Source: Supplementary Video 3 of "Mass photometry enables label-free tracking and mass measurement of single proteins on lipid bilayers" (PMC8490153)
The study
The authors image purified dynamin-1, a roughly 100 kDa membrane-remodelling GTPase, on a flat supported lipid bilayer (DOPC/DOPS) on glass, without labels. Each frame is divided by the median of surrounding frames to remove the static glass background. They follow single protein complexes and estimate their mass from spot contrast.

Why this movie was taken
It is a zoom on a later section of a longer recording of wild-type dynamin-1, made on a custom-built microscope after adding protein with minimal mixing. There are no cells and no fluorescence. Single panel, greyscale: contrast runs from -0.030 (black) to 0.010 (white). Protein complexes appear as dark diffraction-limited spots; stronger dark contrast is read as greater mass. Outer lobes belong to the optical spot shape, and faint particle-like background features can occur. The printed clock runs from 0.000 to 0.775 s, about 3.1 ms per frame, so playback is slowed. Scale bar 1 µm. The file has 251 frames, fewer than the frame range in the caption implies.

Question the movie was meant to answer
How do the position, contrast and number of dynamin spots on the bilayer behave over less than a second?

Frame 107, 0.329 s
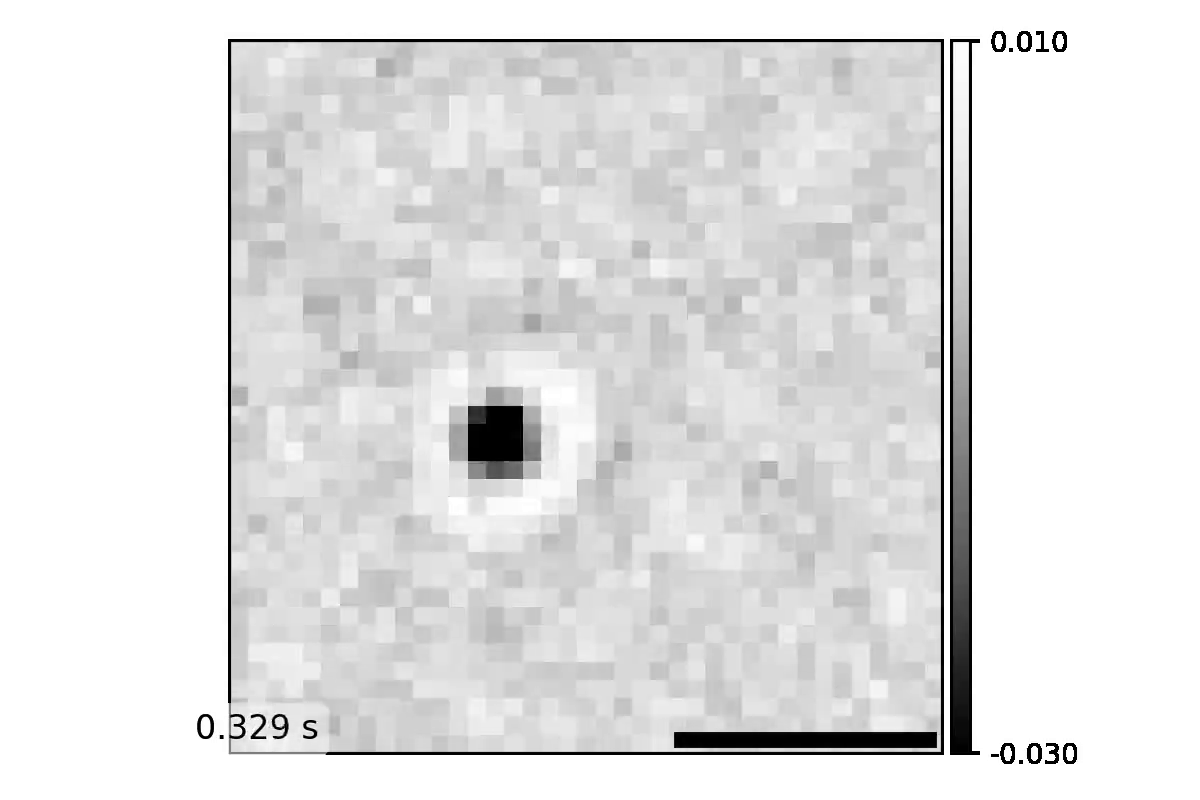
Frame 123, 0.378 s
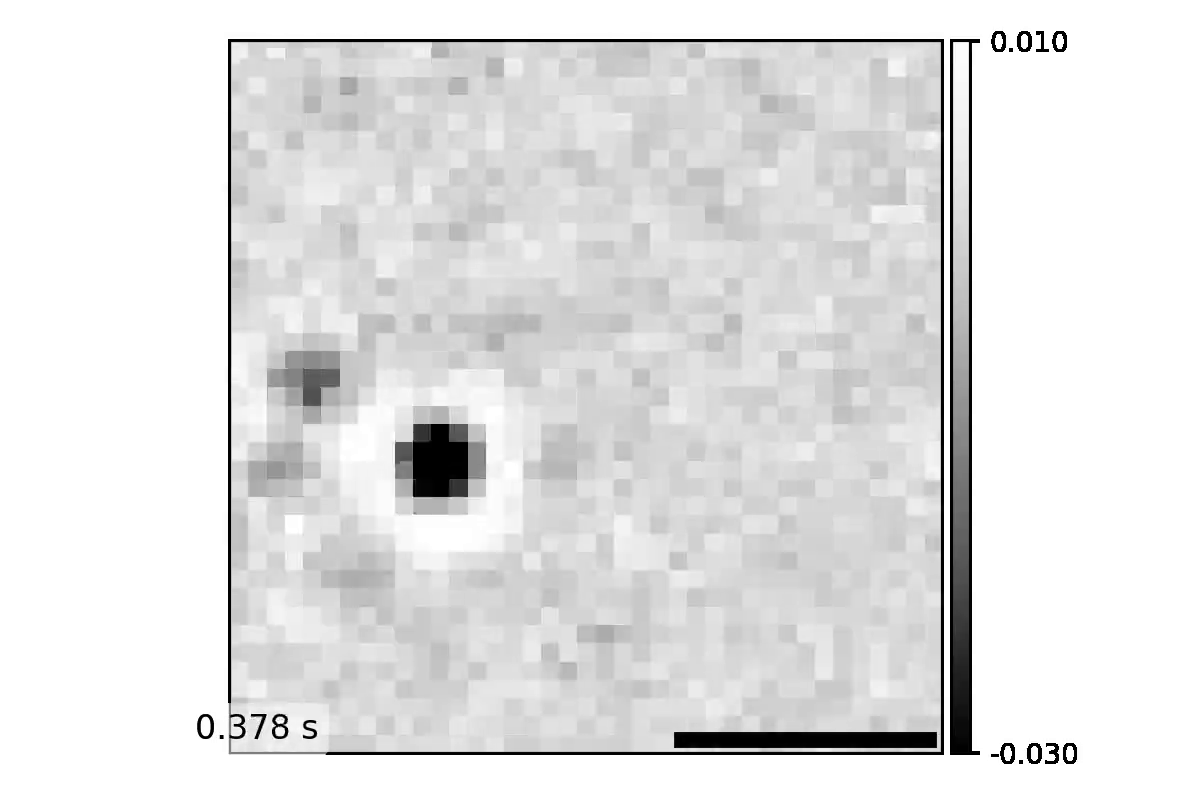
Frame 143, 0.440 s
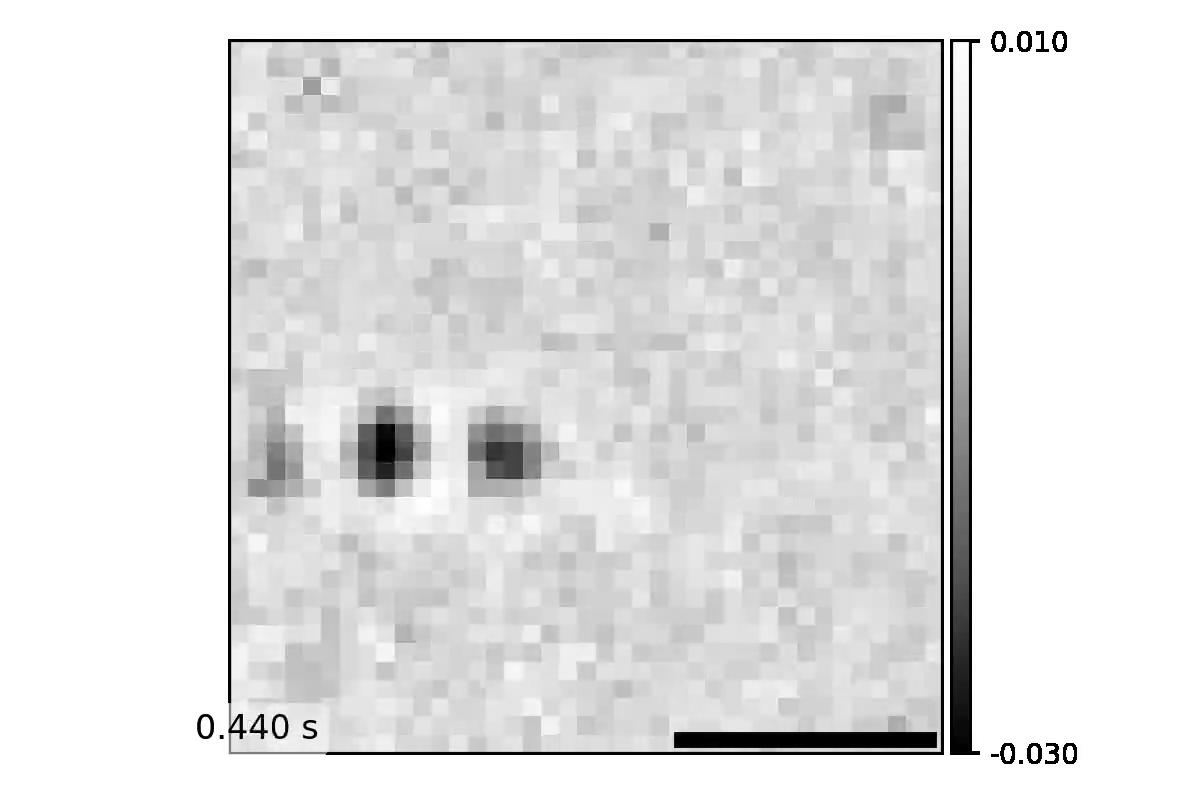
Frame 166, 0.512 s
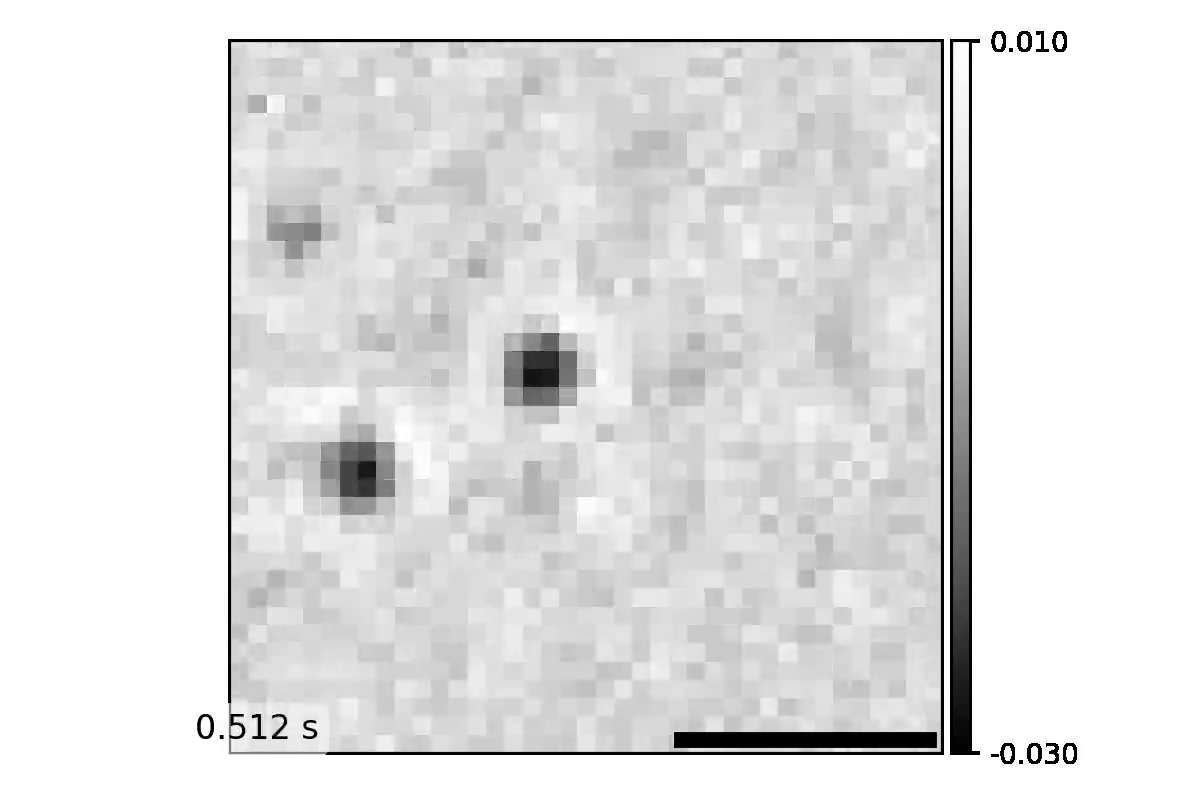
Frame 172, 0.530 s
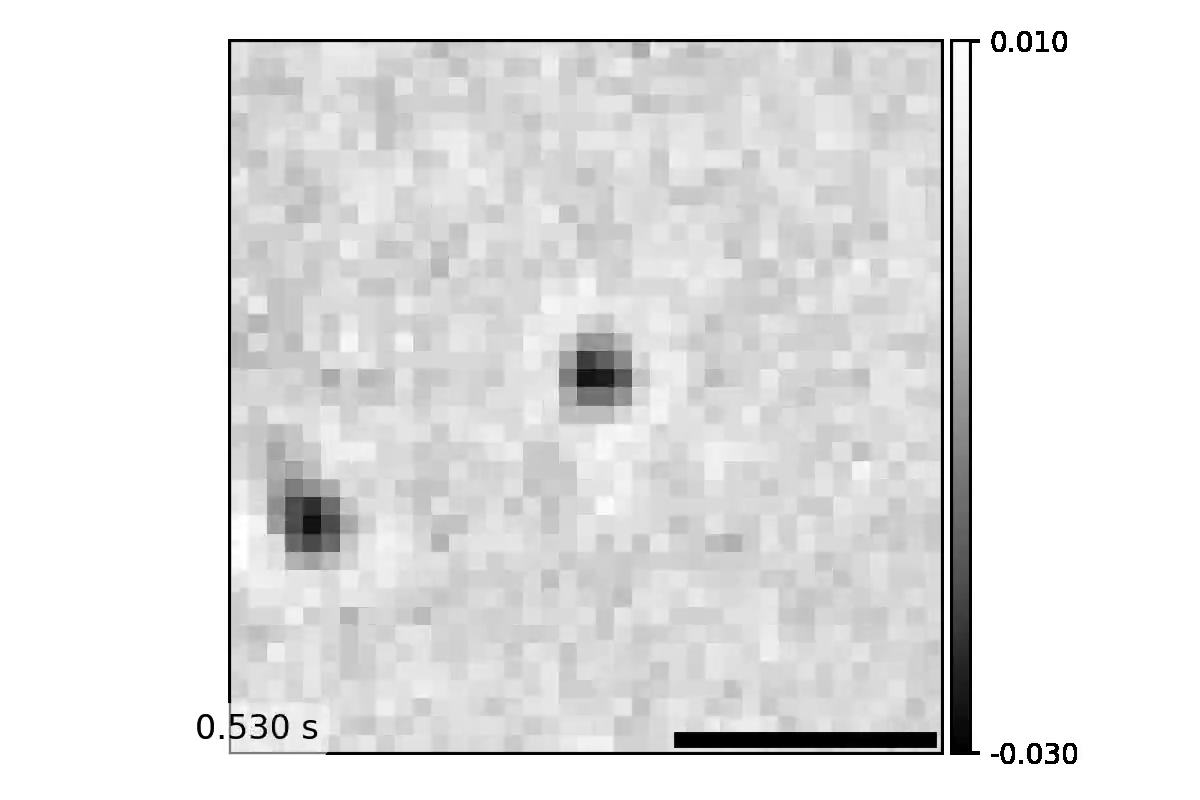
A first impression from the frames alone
A long-lived, round oligomer parts into two large pieces within about two exposures. Seen: one saturated spot persists as a single unit for more than 0.4 s, is stretched at frame 141, and is replaced at frames 142-143 by two separate spots about 0.36-0.45 µm apart that flank its last position. Both are weaker than the parent, so a new arrival alone does not explain the change. Established: dynamin-1 dimers and tetramers join through stalk contacts, and helices normally form on curved necks, which are absent here. Inference: this is fission of one assembly into two sub-assemblies of comparable size, not loss of subunits one by one. A weak internal joint, or two oligomers held only by a loose tether, would give this pattern. It would mean that assembly on a flat membrane is reversible at the level of large blocks.

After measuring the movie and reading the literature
One dynamin complex splits into two similar pieces
In one recorded event, a large dynamin complex on a flat membrane came apart into two pieces of similar size that together keep its optical mass to within about 10%; the pieces overlapped again about 40 milliseconds later and then parted for good, and the authors already report this dissociation.

What could not be tested comes first: raw unclipped contrasts, calibration of this custom microscope, repeat events, and nucleotide or mutant dependence. Everything below concerns one complex in one movie.

The observation holds. A single compact dynamin complex drifts for about 0.43 s, stretches at frames 139 and 141, and is two resolved spots from 142. With clipped pixels censored, the parent is -0.054 at frames 100-117 and -0.059 at 126-138; the pieces are -0.031 and -0.024, summing to -0.056, and later sums are -0.059 to -0.062. Optical mass is therefore kept to about 10%. The 6% dip across the split and the 10% rise before it exceed random error, so gain or loss of a small subunit cannot be excluded. The association event in Video 4 is a positive control: two spots totalling about -0.045 become one of -0.044 to -0.049.

Diffusion agrees. The parent moves at 0.19 um2/s and the separated pieces at 0.4-0.6, the direction the paper finds for larger oligomers. Chance overlap for 138 frames is not plausible. In frames 112-141 no second large spot enters; one faint neighbour comes within about 0.55 um and disappears at 125-126, probably leaving at the left edge. It is too weak to supply either piece. The best reading is dissociation into two comparable pieces. How they were joined is not seen.

The first reader's account stops before the sequel. At 154-160 the pieces overlap again, compact in two of seven frames and stretched in five, then part at 161. Free diffusion gives a return within 14 frames with probability 0.18-0.27, but a seven-frame overlap only 0.06-0.07. Relative diffusion looks free, so no tether is detected; with eleven steps, a weak tether or brief rebinding remains open.

The paper reports the event outright: dissociation into subunits, Fig. 2e and this video, in fewer than 0.1% of trajectories. By matching flipped frames, Fig. 2e shows the second parting; the first parting and re-encounter fall in its 0-170 ms gap. This small detail does not alter the authors' conclusion.

The nearest other paper opened, on MinDE, follows mass gain and loss along single membrane trajectories. The claim that assembly on flat membranes is reversible in large blocks rests on one event and is not supported as a general statement. The finding is real, mostly well described, and already published by the authors, so interest is low.

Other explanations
1) Two independent oligomers overlapping by chance: about 3%. Free particles starting at 110 nm stay under 190 nm for 6 more frames with probability 0.25-0.5, so 138 frames is not plausible unless both were held together; a shared moving trap was not tested.
2) New arrival plus mass loss: about 4%. A faint neighbour near the parent disappears at frames 125-126, while a spot appears at the left edge at 126, which fits it leaving, though it was not tracked across. The parent gained about 0.005 then. This happened about 15 frames before the split and is far too little to supply either piece (-0.024 and -0.031), but capture of a small subunit cannot be ruled out.
3) Loose tether, with true release only at 161: about 12%. Against: relative diffusion at 142-153 is 0.99 um2/s, near the free value of 1.09-1.26, spacing reaches 0.50 um, and a chance return under 190 nm within 14 frames has probability 0.18-0.27. For: the pair stayed under 0.52 um for 12 frames, with free probability 0.48-0.68, and a run of 7 frames under 190 nm, free probability 0.06-0.07. With 11 steps a long weak tether or brief rebinding stays open.
4) Clipping or background artefact: about 1%. Simulated single spots never exceeded gain 56, against 584-1147 at 142-153. The median background can still shift contrasts by several percent.

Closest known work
PMC8490153 (source, opened): same movie, same complex, reported as dissociation into subunits. Left over: only the unmentioned first parting and re-encounter, and the contrast sum measured here.
PMC8490154 (MinDE tracking, opened as passages): attachment and detachment mass steps along single membrane trajectories; a different protein, and no spatially resolved two-piece split in the passages read.
PMC5780043 (dynamin-amphiphysin HS-AFM, opened as passages): helices rearrange into clusters on GTP hydrolysis; tubes and nucleotide, unlike here.
PMC11831976 (enzyme oligomer dissociation by mass photometry; not opened, search result only).

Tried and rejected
Tether from restricted motion: not detected, but underpowered. Chance overlap as the parent: rejected by duration. Clipping bias: simulated, about 3%. Newcomer before the split: searched in frames 112-141; only faint spots found, one unexplained disappearance at 125-126. Stable rejoining: only 2 of 7 overlap frames fall within the parent's usual range. Subunit count: not possible without this microscope's calibration. Automatic pairing in Video 4 caught a third spot at frames 100-105, so only frames before 97 and after 106 were used.

